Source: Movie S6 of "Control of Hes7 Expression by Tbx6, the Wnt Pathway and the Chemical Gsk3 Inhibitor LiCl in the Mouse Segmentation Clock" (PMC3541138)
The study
Somites form about every two hours from the presomitic mesoderm (PSM) of the mouse embryo, paced by the segmentation clock, of which the gene Hes7 is a crucial component. The authors study how the Hes7 promoter is regulated, using reporter embryos, cell culture and chemicals that act on the Wnt pathway.

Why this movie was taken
It tests a Wnt inhibitor. The tail of an E10.5 transgenic embryo carrying a Hes7 promoter luciferase reporter was cut up to the second somite, placed in medium with luciferin and 5 µM XAV939 (a small molecule that stabilizes Axin and increases beta-catenin degradation), and imaged immediately at 37°C. The single grey-scale panel shows bioluminescence; brighter means more luciferase light, a readout of Hes7 promoter activity. The printed clock runs from 00:00 to 06:10, probably hours:minutes. There is no scale bar, and neither orientation nor structures are labelled.

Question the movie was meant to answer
What does Hes7 promoter activity do over time and space in the presence of this Wnt inhibitor?

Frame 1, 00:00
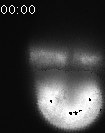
Two columns of presomitic mesoderm (PSM) flank the axial midline of this tail and join at the tail bud, where the next somites' precursors reside. In other work, Hes7 protein represses its own promoter after a delay, so each cell's transcription rises and falls about every two hours. FGF and Wnt signalling support posterior expression, while Notch helps sustain oscillation and aligns neighbouring cells. Phase differences make activity appear to travel anteriorly, slowing into a stripe near where a somite will form; cells need not move.

At the start, the clock is strongly active. Promoter-driven light fills a U-shaped posterior domain, which I take to be tail bud and both posterior PSM arms, with the dimmer notch between them being midline tissue. The black specks within it are probably saturated pixels, so peak activity may be underestimated. Farther anterior, paired weaker bands cross the left and right PSM, beyond a low-activity zone. This suggests an older wave ending anteriorly while a new one builds behind it, though one frame cannot show direction.

XAV939 has only just been added, so this pattern mostly reflects earlier signalling. The test is whether reduced beta-catenin weakens, slows or stops subsequent waves, or leaves them running.

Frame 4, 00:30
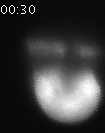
The old wave is dying out in the anterior PSM while the next one begins to shift out of the tail bud, so the clock is still progressing half an hour into XAV939. The paired anterior bands fade steadily on both sides without spreading. This supports my earlier reading that they mark a finished cycle, in cells where promoter activity has probably stopped and luciferase is being lost.

Posteriorly, the left and right PSM arms stay near their peak while the tail bud has just begun to slip, by about 5%, so the two are now almost level. The arms' anterior edge gains slightly on the fading bands. The whole explant has also drifted anteriorly, so only this relative advance counts as wave movement. Tail bud cells are probably entering Hes7-mediated repression before the PSM cells ahead of them, although clipped light at the start makes so small a lead uncertain.

Light lags transcription, and Axin stabilization needs time to lower beta-catenin, so this wave was probably launched before the drug acted. Whether the tail bud fires again is the informative test.

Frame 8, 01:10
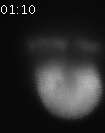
The posterior PSM and tail bud are now going down through the falling half of their cycle: promoter output has probably dropped well below luciferase loss, so light falls steadily across the whole U. The tail bud loses about 37% and the arms about 30%, leaving the tail bud dimmer than both arms and supporting my earlier view that its cells enter repression ahead of the PSM. The arms dim least at their anterior margin, which closes slightly on the left older band after allowing for continued drift. Those bands have lost almost half their light but remain distinct. The wave is therefore still shifting forward, mostly because light is lost behind it; no region clearly brightens.

Delayed Hes7 repression would produce this decline without any drug. Falling beta-catenin could deepen it by withdrawing Wnt support, and a general loss of light from stressed tissue could contribute, since old bands and posterior domain fade together. Only renewed tail bud activity, or its absence, will separate a normal trough from a failing clock.

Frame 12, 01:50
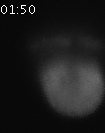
The tail bud and both PSM arms are still in the falling phase, with no sign of a new round of Hes7 promoter firing. Their light drops to roughly half over about 40 minutes, with somewhat smaller losses at the end. That course resembles short-lived luciferase decaying with little replacement, although some transcription may continue. The arms' proportional lead over the tail bud grows from about 12% to 18%, and once drift is allowed for, their anterior margin still creeps toward the older bands. The existing wave is thus inching forward as it fades, mainly because posterior cells lose light fastest.

The tail bud was bright at the start, so a strict two-hour clock should be bringing it back near a peak by now. Explanted tails run slower, however: in the untreated tail of this study (Movie S1), successive tail bud peaks come roughly 2.7 to 3.5 hours apart, and its tail bud is also dimming at this time. This decline therefore still fits an ordinary trough as well as falling beta-catenin weakening reactivation.

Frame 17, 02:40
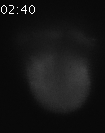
The posterior PSM and tail bud are still running down 2 h 40 min after the start, with no new round of Hes7 promoter activity, but at explant pace the restart is not yet overdue. In the untreated tail (Movie S1) the tail bud is also still falling now and reaches its trough near 3 hours. Here light drops to a little over half in 50 minutes. The fall slackens to a halving time of about an hour without turning into a rise, so any renewed firing is too weak to offset reporter loss.

The arms' lead over the tail bud grows to almost 30%, and the left arm's anterior margin moves a little closer to the faint older band; on the right, the band itself tilts away as the tissue bends. The old wave is therefore still inching forward while it fades, mostly because light disappears behind it.

Related Hes7 reporters use destabilised luciferase [PMC5869006], so so slow a fall probably includes residual, declining transcription. Loss of beta-catenin support would fit, but so would a deep trough. Declining cell health or luciferin supply could also dim every region alike.

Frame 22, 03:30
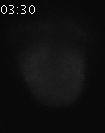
The posterior PSM and tail bud remain without a new cycle at 3 h 30 min, the time at which the untreated tail's tail bud (Movie S1) has just turned upward from its trough. Here light halves again in 50 minutes, with no pause or rebound, so the treated tissue is beginning to part from the control. The arms stay about 20 to 25% brighter than the tail bud. The older bands are very faint yet still distinct in place, and the left gap ahead of the arms no longer narrows clearly, so no fresh wave is travelling.

Self-repression alone is becoming a poor explanation. In other work, Hes7 protein has a half-life of about 22 minutes [PMC1402261], so a silenced promoter should have been released by now. The failure to refire suggests missing activation, as expected if XAV939 has depleted beta-catenin, directly or through weakened Notch or FGF input. In stem-cell-derived PSM, another Axin stabiliser, IWR1, quickly damps Hes7 oscillation and lowers its level [PMC5869006]. The similar fractional loss everywhere still allows for falling ATP or luciferin.

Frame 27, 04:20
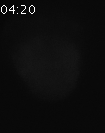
The clock's output keeps running down: at 4 h 20 min, when the tail bud of the untreated tail (Movie S1) has been brightening for more than an hour, the PSM and tail bud here still have not refired. Their light falls by about half again in 50 minutes, without a sustained rebound, and the old anterior bands sink into background, so no wave forms or travels. The decline can no longer be read as an ordinary trough at explant pace.

The steady fall also argues against another failure mode. If the cells kept cycling at full strength but lost synchrony, for instance through weakened Notch coupling, their summed light should level off at an intermediate value instead of sinking toward background. Weak, unsynchronised pulses could still be hidden. Loss of promoter activation across the tissue therefore fits better, probably because beta-catenin stays low, with residual luciferase or its mRNA draining away.

The arms keep a lead of nearly 20% over the tail bud, so the old posterior-to-anterior phase pattern survives as a residue. The drifting tissue keeps its rounded outline, but that does not exclude falling ATP or luciferin.

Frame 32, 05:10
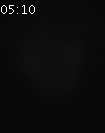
The PSM and tail bud still have not restarted the clock at 5 h 10 min, when the tail bud of the untreated tail (Movie S1) is reaching a new peak. Here the faint U loses roughly another half of its remaining light in 50 minutes and is now only slightly above background. No region rebounds and no wave crosses the drifting tissue; the arms remain slightly brighter than the midline.

The halving time has stayed near 45 to 60 minutes for hours. In the untreated tail, anterior PSM light can halve in about 30 minutes, so the reporter can disappear faster than it does here. If the display scales are linear, something slower than luciferase loss probably sets this pace: residual transcription or reporter mRNA dwindling across the tissue, as gradual loss of beta-catenin support could produce, although declining ATP or luciferin could too.

The untreated tail shows that these culture conditions can sustain cycling. A constitutive luciferase in the treated tail would still be needed to separate promoter failure from general decline.

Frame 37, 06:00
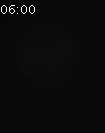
The Hes7 clock has not restarted after six hours, about two cycles at the pace of the untreated tail (Movie S1): promoter-driven light from the PSM and tail bud has sunk almost into background. Over the last 50 minutes the faint tissue outline loses roughly another half of its light and keeps drifting. No region rebounds, and the arms can no longer be told reliably from the midline, so no wave is detectable.

Since drug addition, the posterior activity already present has shifted only slightly forward, then faded without a successor. Because light was lost in the tail bud and PSM alike, the tissue probably lost promoter activation generally, as beta-catenin depletion would predict, rather than only slowing its clock. Dose matters in other work: in mouse explants, 100 µM of the Wnt inhibitor CKI-7 lengthens the Hes7 cycle in many cases, while 200 µM strongly reduces Hes7 expression [PMC2686089].

The tail given 1 µM XAV939 (Movie S5) brightens again in the same culture, so luciferin does not routinely run out by now. Failing health in this explant remains possible, and whether Wnt acts directly on Hes7 or through Notch or FGF cannot be read here.

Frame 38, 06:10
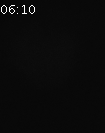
The PSM and tail bud do not refire in these ten minutes; they simply keep running down. Hes7 promoter-driven light, already barely above background, drops by about another eighth, the same pace as in the preceding hours, with no brightening in the tail bud and no wave in the arms. Ten minutes is short against a cycle of two to three hours, so this interval adds little on its own.

It extends the absence of a restart to 06:10, as expected if XAV939 keeps beta-catenin too low to support promoter activation. Weak pulses in a few cells could still lie below detection. Washing the drug out would be a useful test: returning waves would show that the cells and their luciferin supply were still competent, whereas continued darkness would leave tissue decline as an explanation.

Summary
Cells of the PSM and tail bud normally switch the Hes7 promoter on and off about every two hours: Hes7 protein represses its own promoter, then decays, and activating inputs fire it again. Phase differences between cells make activity sweep anteriorly. At 00:00 the tail bud and both PSM arms were strongly active behind paired bands, probably the end of an older wave. By 01:10 the bands had lost almost half their light, the tail bud had dimmed ahead of the arms, and the arms' anterior margin had gained slightly on the left band. This wave, probably launched before XAV939 took effect, kept inching forward until about 02:40 while fading, mostly because light was lost behind it. From about 01:00 light fell everywhere by roughly half every 40 to 60 minutes, without a rebound. The bands stayed in place as faint traces past 03:30. By 05:10 the outline was only slightly above background and by 06:10 it was almost lost; the file continues to 09:40 with further decline and no restart. Promoter activation probably failed across the tissue as beta-catenin fell.

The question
With 5 µM XAV939, reporter light completes only the fall of the existing cycle, then fades to near background in the tail bud and both PSM arms. No second cycle or new travelling wave appears, although weak pulses in single cells could be hidden. The untreated tail (Movie S1) also dims until about 03:00, so the early fall is not diagnostic. Its tail bud then brightens again and peaks near 05:10, 07:50 and 10:50, so divergence begins around 03:30 and is plain by 04:20. Tails in 1 µM XAV939 (Movie S5) or the Wnt inhibitor CKI-7 (Movie S7) dim early but brighten again, so luciferin does not routinely run out. Cause is only partly answered: each condition is one tail, there is no constitutive luciferase, failing health in this explant remains possible, and direct and indirect Wnt effects cannot be separated. In stem-cell-derived PSM, another Axin stabiliser, IWR1, also damps Hes7 oscillation and lowers its level [PMC5869006].

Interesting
1. The tail bud dims before the PSM arms. The arms go from level with it at 00:30 to almost 30% brighter at 02:40, then lose that lead slowly. Phase order may persist while activation fails, or tail bud cells may depend more on Wnt. The order is fairly certain, its cause is not. Adding XAV939 at different clock phases, beside vehicle controls, would separate these.

2. Light declines for hours at similar rates everywhere, close to a steady halving each 50 minutes, apart from a slight slackening around 01:50 to 02:30. Untreated anterior PSM can halve in about 30 minutes, so residual transcription or reporter mRNA may be running down, or the slackening may be a failed attempt to refire. I am confident of the trend, not the mechanism, because display scaling is unknown and the tails differ. Raw photon counts, intronic Hes7 RNA and a transcription block giving the reporter's lifetime would test it.

3. By 03:30 the old bands look arched and the posterior outline slightly more tapered and tilted. The untreated tail's arms also bend and splay, so this is probably ordinary bending of a cut tail, though Wnt loss may alter tissue movement. Confidence is low in so dim an image. Brightfield imaging or nuclear tracking with and without drug would decide.

